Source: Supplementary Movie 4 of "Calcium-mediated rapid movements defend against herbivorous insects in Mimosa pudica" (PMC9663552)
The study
The authors made transgenic M. pudica carrying a calcium sensor, touch or wound its leaves, record calcium, electrical signals and leaflet movement, and test what drugs and gene editing do to them.

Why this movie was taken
It is the drug-treated counterpart of a film of an untreated leaf. The cut leaf was pretreated with La3+, a calcium channel blocker (50 mM in the matching figure, taken up through the petiole for 2-3 h, then at least 1 h recovery). A leaflet was wounded with scissors; the wound time and site are not marked in the frames seen. The plant expresses GCaMP6f, brighter when cytosolic calcium rises. Single panel, fluorescence microscope, false colour, apparently black-purple (low) through red to yellow-white (high). The view covers leaflets and their bases, the tertiary pulvini (motor organs). The printed clock runs from 0.00 to 30.33 s over 31 frames, about 1 s apart. No scale bar in the frames seen.

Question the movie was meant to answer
In a La3+-treated leaf, what, if anything, happens to calcium at the tertiary pulvini and to leaflet position after wounding?

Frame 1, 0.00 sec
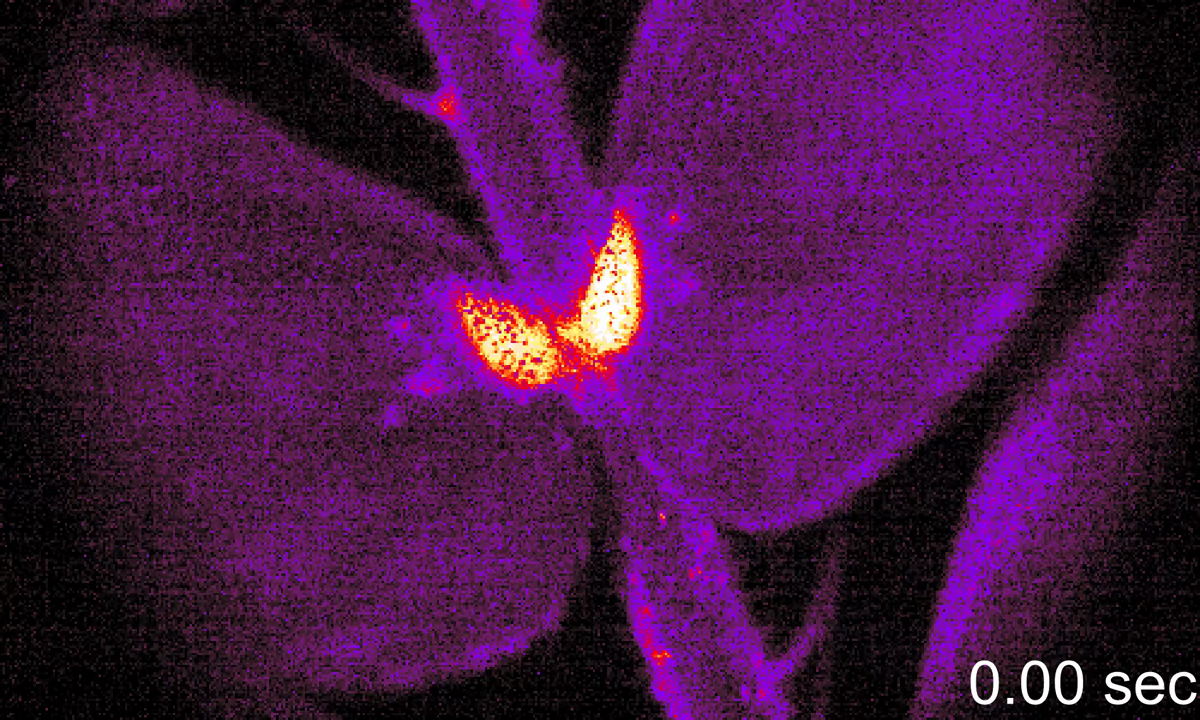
A pair of *Mimosa* leaflets sits on either side of the rachilla, the stalk that carries the vascular strand, and each joins it through a tertiary pulvinus, a small motor organ. In untreated leaves, other work shows that wounding sends electrical and calcium signals along the vasculature. When these reach a pulvinus, its motor cells are thought to release ions and then water, and turgor loss on the upper side folds the leaflet upward. La3+ blocks calcium channels, so this experiment probes whether calcium can still rise in the pulvini after wounding, and whether the leaflets can still fold.

At the start, the pair is open, with the broad blades spread away from the rachilla and a wide gap between them. GCaMP6f signal is far stronger in the two pulvini than in the blades or rachilla, and the right-hand one is near the top of the scale. That does not show that calcium is already raised: small, densely packed motor cells, stronger sensor expression or autofluorescence could all give a bright baseline, so only change over time will be informative. It could also make a further rise harder to see. The blades and stalk are uniformly dim, with no calcium wave evident, though one frame cannot show whether the wound has yet been made.

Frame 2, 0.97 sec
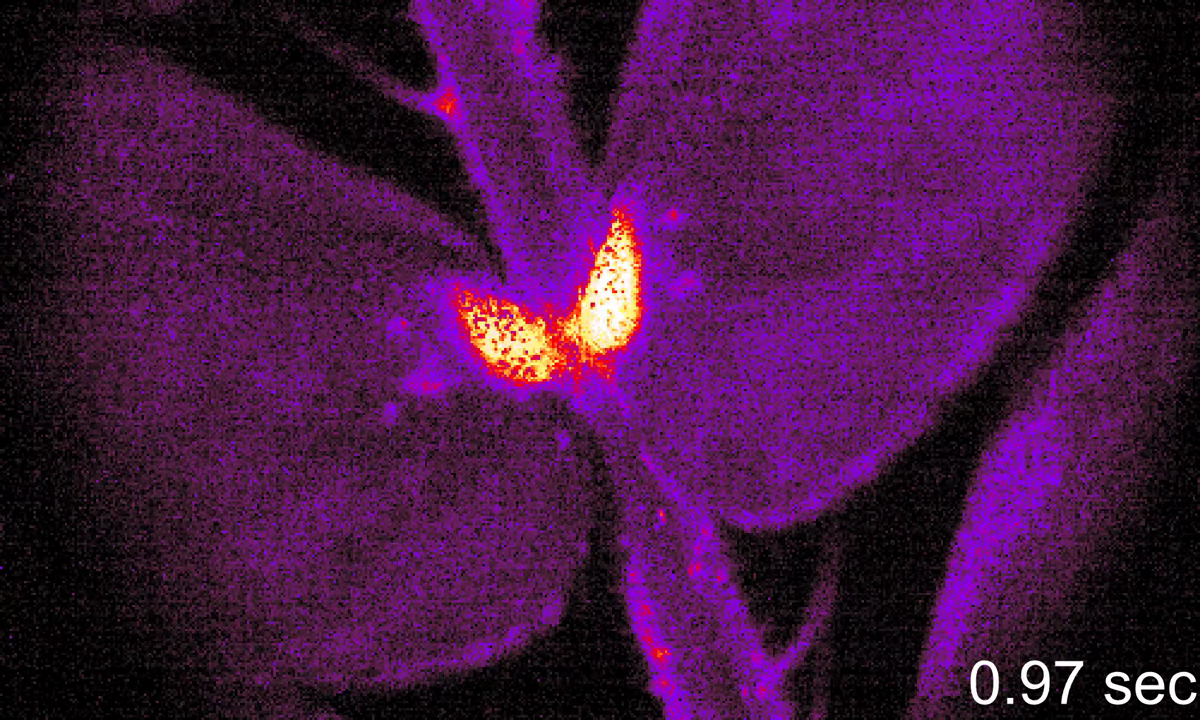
The pulvini hold their resting calcium through this second: neither motor organ shows a clear GCaMP6f gain, no signal front travels along the rachilla or through the blades, and the pair stays open. The whole leaf does slide slightly along the line of the rachilla, by less than a fiftieth of the length of the right pulvinus. Pulvini, blades and stalk move together, so this is a passive shift, perhaps settling after handling, and not leaflets bending on their pulvini.

The bright pulvinar signal therefore looks like a steady baseline so far, not a transient caught midway, although one second is too short to rule out a slow rise or decay. The motor cells have probably kept their turgor, since the leaflets remain spread. This cannot yet be credited to La3+: the scissors may not have cut, or a signal from the wound may not have reached this pair. A drug block becomes the better explanation only if the quiet continues well after wounding.

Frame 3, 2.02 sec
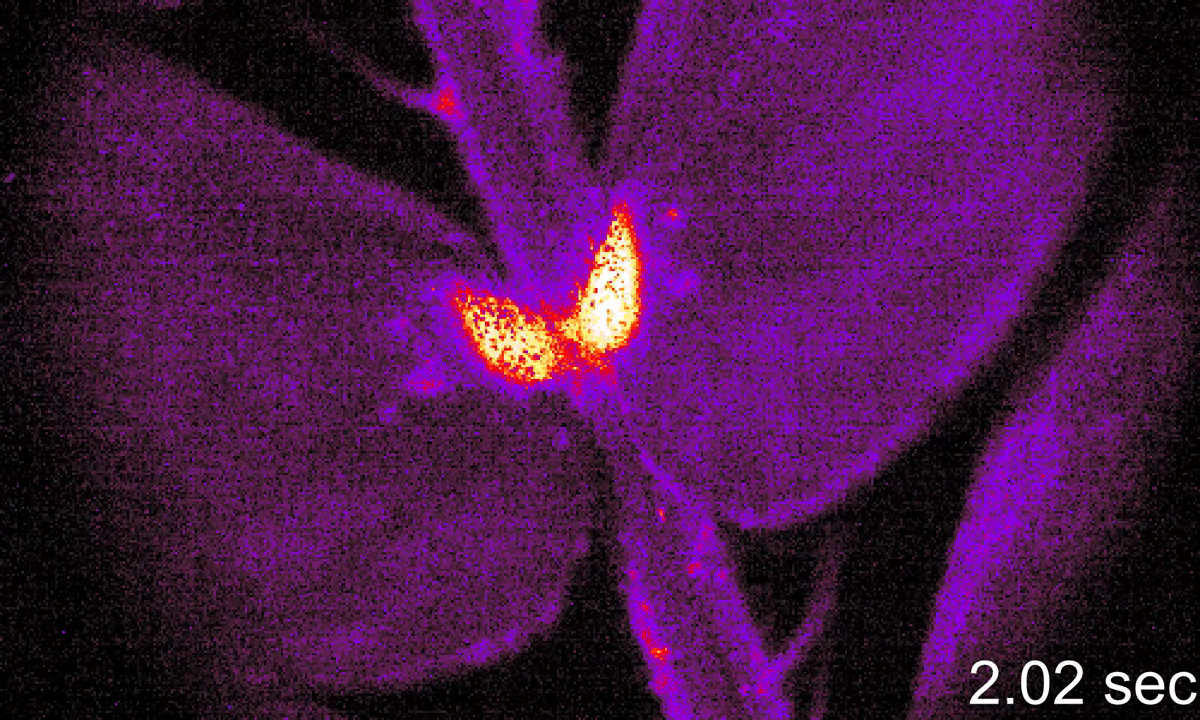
The motor organs are still at rest two seconds in: GCaMP6f in both pulvini keeps the same level and the same pattern, the right one still brighter than the left, and no rise spreads along the rachilla or into the blade tissue. A cytosolic calcium surge large enough to fill a pulvinus should have brightened at least the left one, which has some room left on the scale, so the steady signal there is more informative than the near-saturated one on the right.

The leaflets also remain spread. The slide along the rachilla continues in the same direction but more slowly, and it carries the pulvini, stalk and blade margins by the same amount. Folding would swing the blades toward the rachilla relative to their pulvini, which does not happen, so this is a leaf coming to rest and not motor cells losing turgor. The motor cells are therefore probably still turgid. With the cut unmarked, this may simply be the pre-wound baseline, and it does not yet test La3+.

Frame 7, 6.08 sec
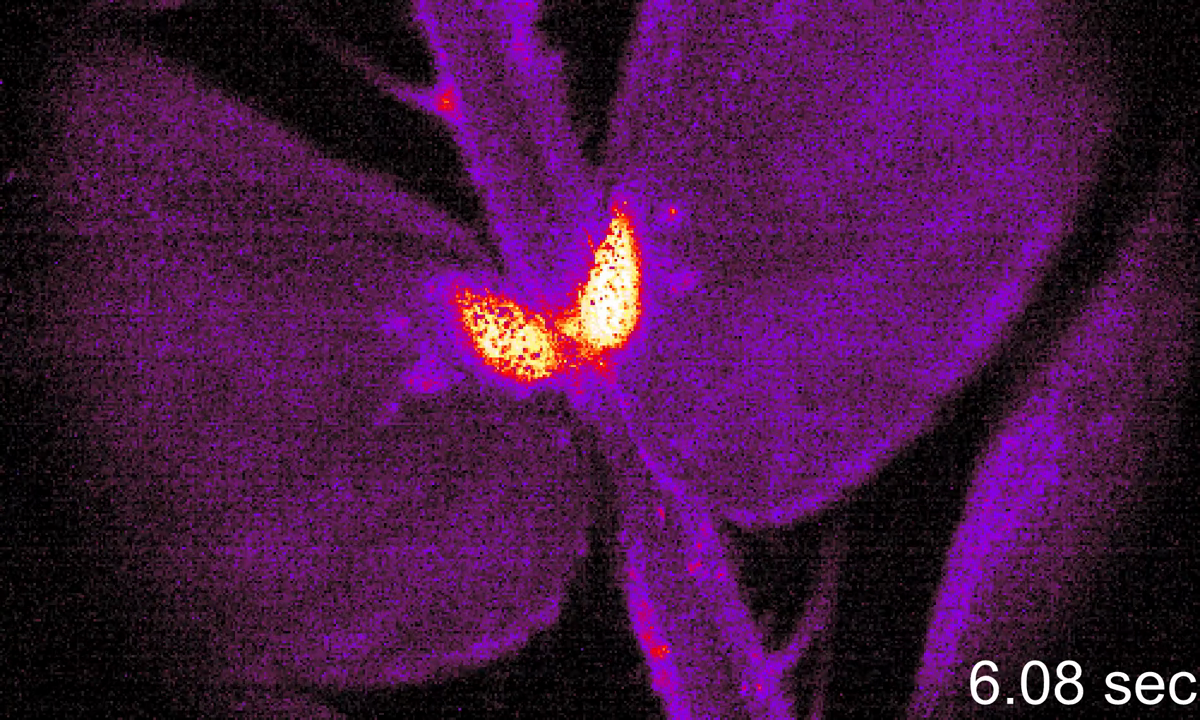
The motor organs remain at rest through these four seconds. GCaMP6f keeps its level and pattern in both pulvini apart from pixel-scale flicker, with no sustained rise in the left one and no front moving along the rachilla or across the blades. The steadiness strengthens the view that the bright pulvini are a baseline rather than a decaying transient.

The pair also stays open. The whole leaf finishes its slide along the rachilla and is nearly still by about five seconds, having moved some 4% of the length of the right pulvinus since the start, while the pulvini and blades keep their places relative to each other. Such a decaying, shared shift suggests a leaf settling after a disturbance; it could even follow the cut, but nothing here shows that. Sampling once a second is unlikely to hide a full response: in the paper's film of an untreated leaf, the pulvini stay bright for about two seconds after firing, and folded *Mimosa* leaflets normally take minutes to reopen. The motor cells have therefore probably not released enough ions and water to bend the leaflets. Whether La3+ is holding the response back, or the wound signal has yet to arrive, remains unresolved.

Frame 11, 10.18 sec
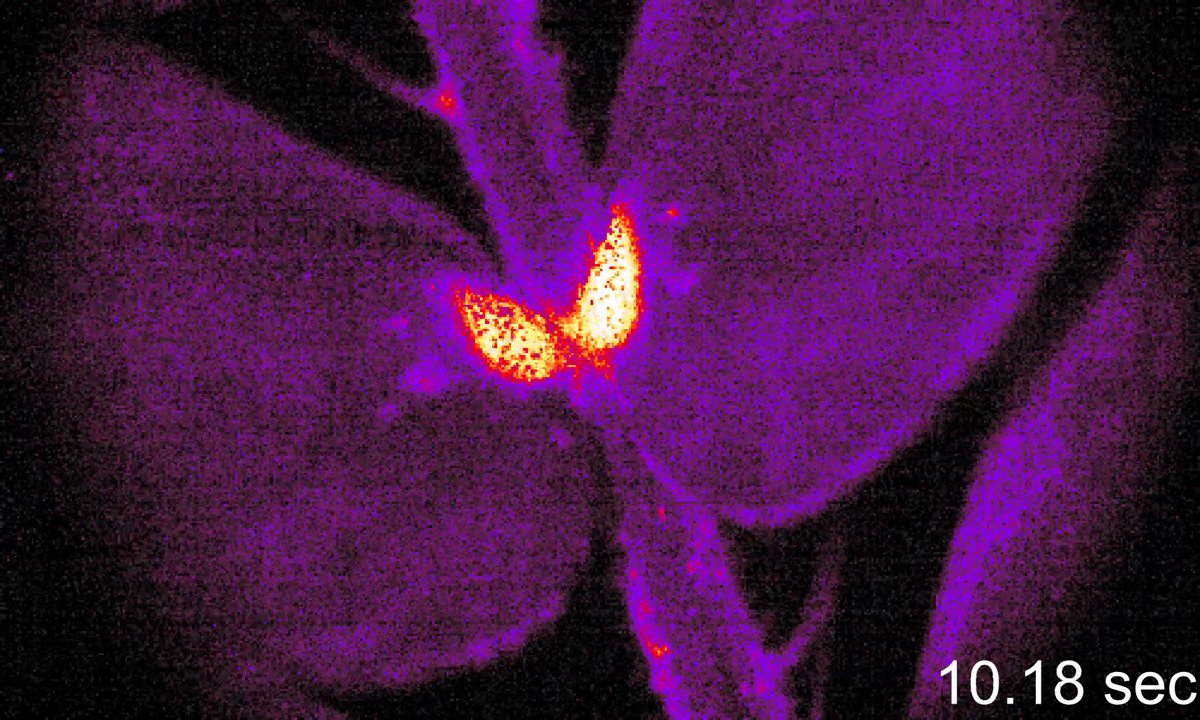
The motor organs stay in their resting state through ten seconds. GCaMP6f holds the same level and pattern in both pulvini, with only grain-scale flicker, and no front crosses the rachilla or blades. The leaf has stopped settling and the leaflets remain spread, without a swing toward the rachilla, so the motor cells have probably kept their turgor.

The quiet so far is only weak evidence for a block. In the paper's films of untreated leaves, a pulvinus can fire about a second after its own leaflet is cut, but the next pair fired roughly ten seconds after the cut, and in another leaf the calcium signal spent about fifteen seconds crossing the wounded leaflet before it reached the rachilla. If the cut came at or before the start and lay on one of these leaflets, La3+ may already have suppressed the calcium rise or stopped the signal before it arrived; absence of calcium here cannot tell these apart. If the cut was farther away, the signal could still be on its way. No tug that might betray the scissors follows the settling at the start, so the cut may equally be still to come.

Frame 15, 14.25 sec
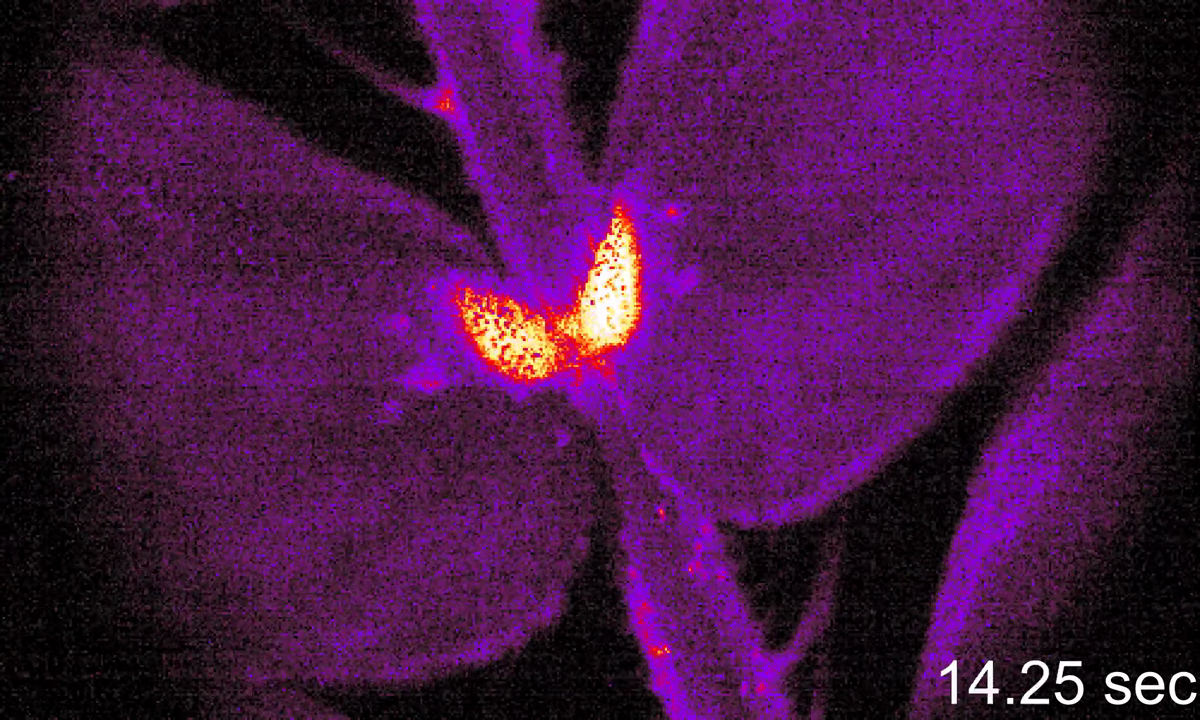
The motor organs stay at rest to just past fourteen seconds, with no event to report. GCaMP6f in both pulvini differs only by grain-scale flicker, the rachilla and blades carry no calcium front, and the pair remains spread, its margins wavering without a sustained swing, so the motor cells have probably kept their turgor.

The flat signal also argues against a slow calcium build-up in the left pulvinus, where the scale still has room; the near-saturated right one could hide a modest rise. If the wound has already been made, neither entry through the plasma membrane nor release from internal stores is producing a visible rise here. That would fit La3+ blocking entry, and with it any store release that entry would trigger, but without a marked cut this could still be the pre-wound baseline.

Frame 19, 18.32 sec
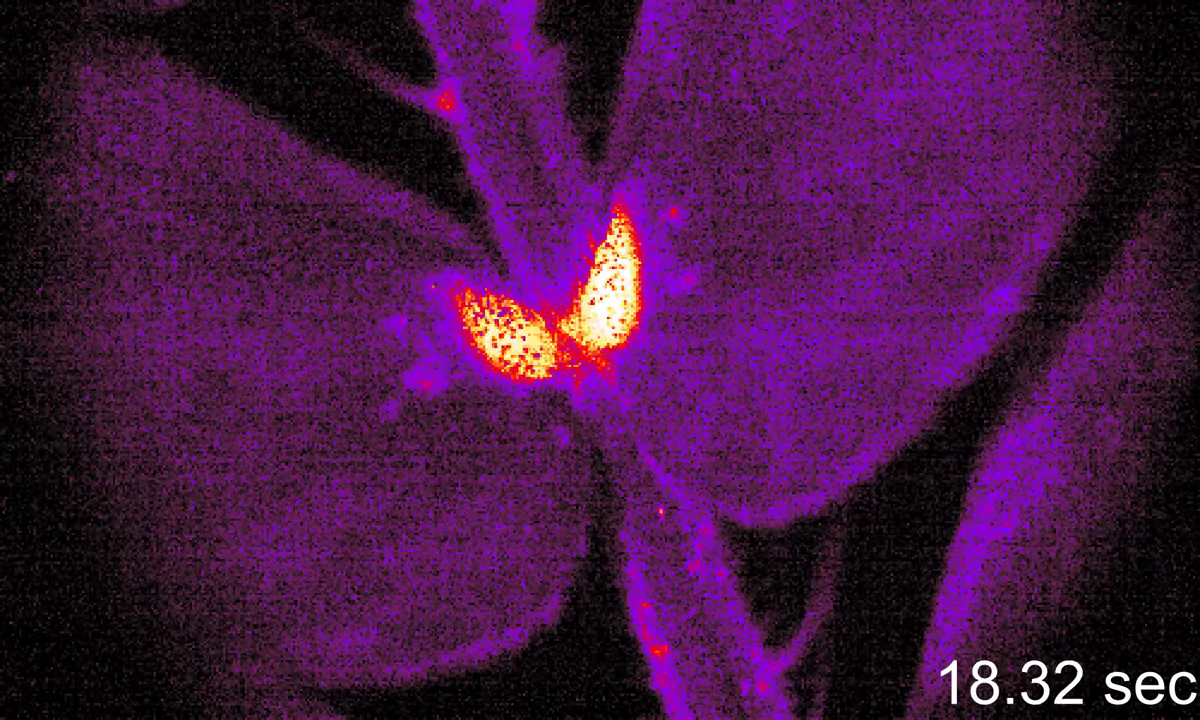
The motor organs remain at rest past eighteen seconds. GCaMP6f in both pulvini shows only grain-scale flicker, with no sustained gain in the left one and no front along the rachilla or through the blades. The pair stays open, and the right blade's margin wavers without swinging progressively toward the rachilla.

The open posture also says something about the drug: long La3+ exposure has not collapsed the leaflets, so the motor cells probably still keep the ion gradients and turgor that folding would spend. A missing response would then be less likely to reflect cells already drained, and more likely a failure to trigger ion and water release. Turgor alone does not prove they can still respond, however; La3+ is not specific to calcium channels, and this movie has no washout or untreated leaf to compare. The unmarked cut still leaves a pre-wound baseline possible.

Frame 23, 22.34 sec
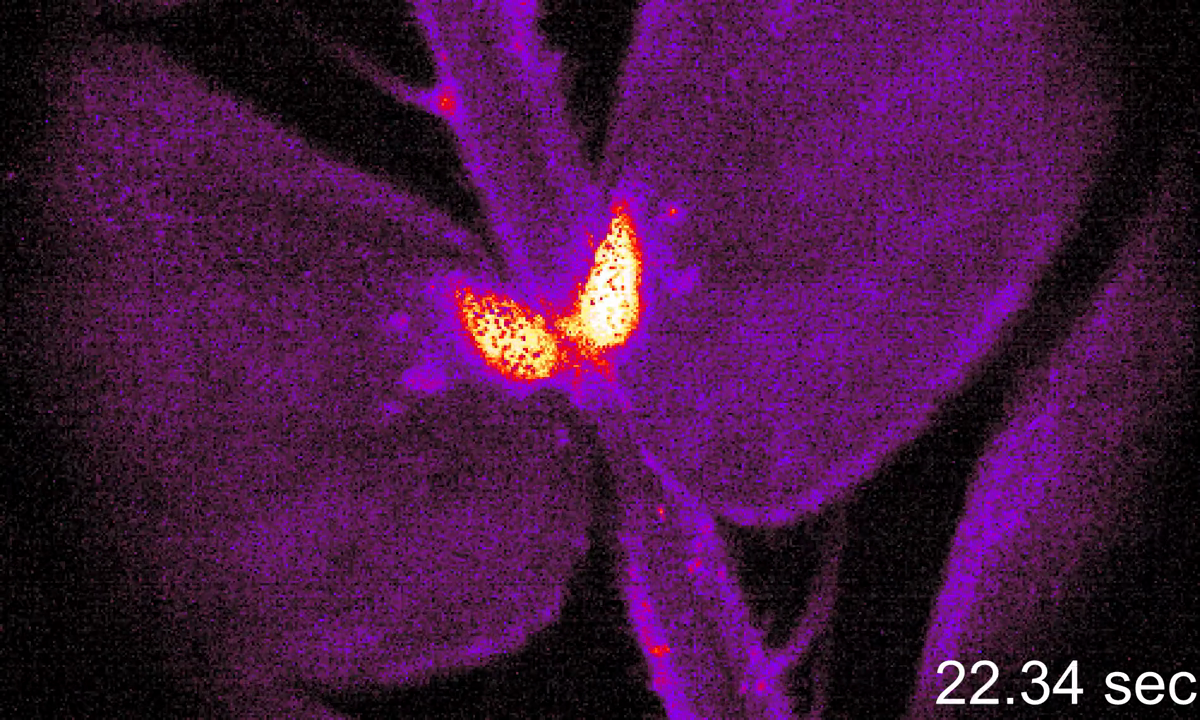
The motor organs remain at rest past twenty-two seconds. GCaMP6f in the left pulvinus, where a rise would be easiest to see, shows only grain-scale flicker; the right one stays near saturation, and no front crosses the rachilla or blades. The leaflets are still spread, their margins wavering back and forth, so the motor cells have probably kept their turgor.

The two pulvini join the rachilla at the same level, so a wound signal travelling in its vascular strand would be expected to reach both almost together. That neither leaflet folds makes one unresponsive motor organ an unlikely explanation. If the cut has been made, La3+ has more probably stopped the signal upstream or blocked calcium entry on both sides. Some calcium change below the sensor's visible range remains possible, as does a cut still to come.

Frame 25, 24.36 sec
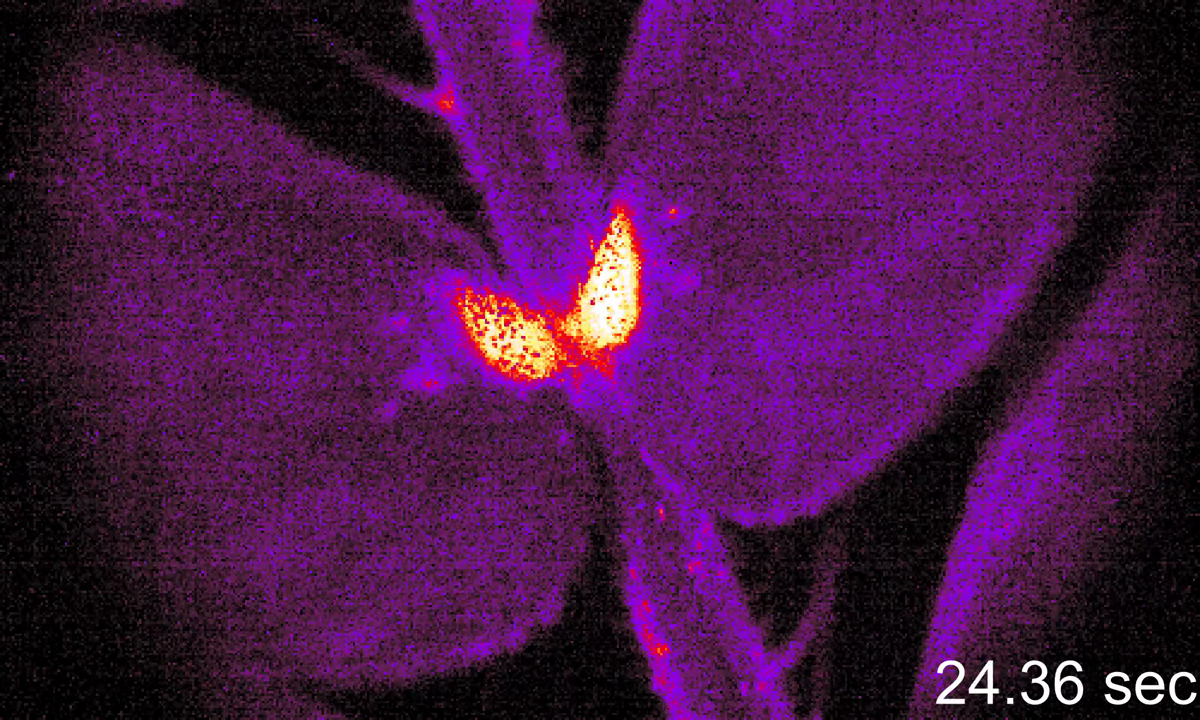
The motor organs remain at rest past twenty-four seconds. GCaMP6f in the left pulvinus keeps its level apart from grain-scale flicker, the right one stays near the top of the scale, and the pair remains spread. The right blade's margin shifts only slightly, within its earlier wavering, so the motor cells have probably kept their turgor.

The rachilla shows no calcium front either, and its few bright points stay fixed, but this is weaker evidence than the quiet pulvini. Its vascular strand lies beneath cortical tissue, where a calcium rise confined to a few cells could be too dim to see, and an electrical signal would not appear on GCaMP6f unless calcium changed with it. If the cut has been made, a signal might therefore still reach the pulvini and fail there because La3+ blocks calcium entry, or it might fade upstream. The movie cannot separate these, nor exclude a cut still to come.

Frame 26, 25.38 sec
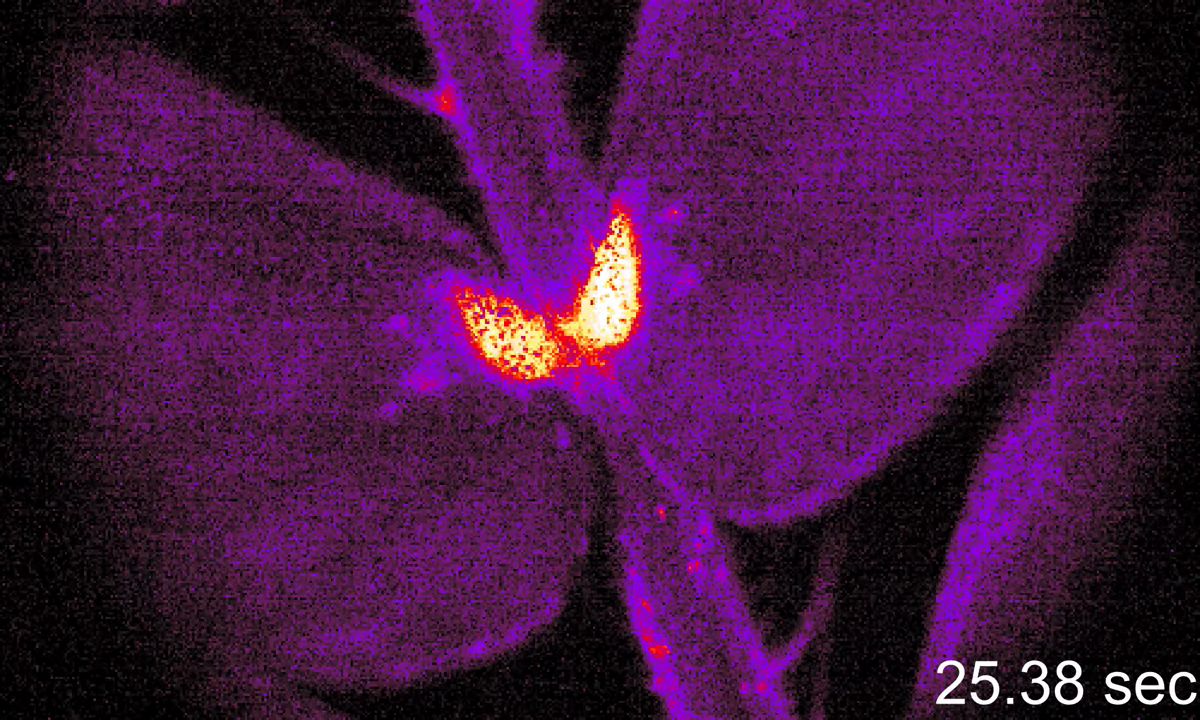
The motor organs remain at rest through this second. GCaMP6f in both pulvini changes only by grain-scale flicker, no front enters the blades or rachilla, and the pair stays spread. The right blade's margin shifts no more than it has before, so the motor cells have probably kept their turgor.

The visible parts of the blades also show no cut edge and no local calcium flash. The missing edge is the stronger clue that the wound, if already made, lies outside this view. The missing flash says less: in the paper's untreated leaves tissue around the cut brightens and the signal spreads from it, but in a companion film of another La3+-treated leaf the cut leaves a thin bright edge with no clear spreading rise, so the drug may blunt calcium even at the injury. With the wound elsewhere, these pulvini would depend on a signal travelling to them. Their continued quiet fits La3+ blocking that signal or the calcium entry it should trigger, but a cut still to come is not excluded.

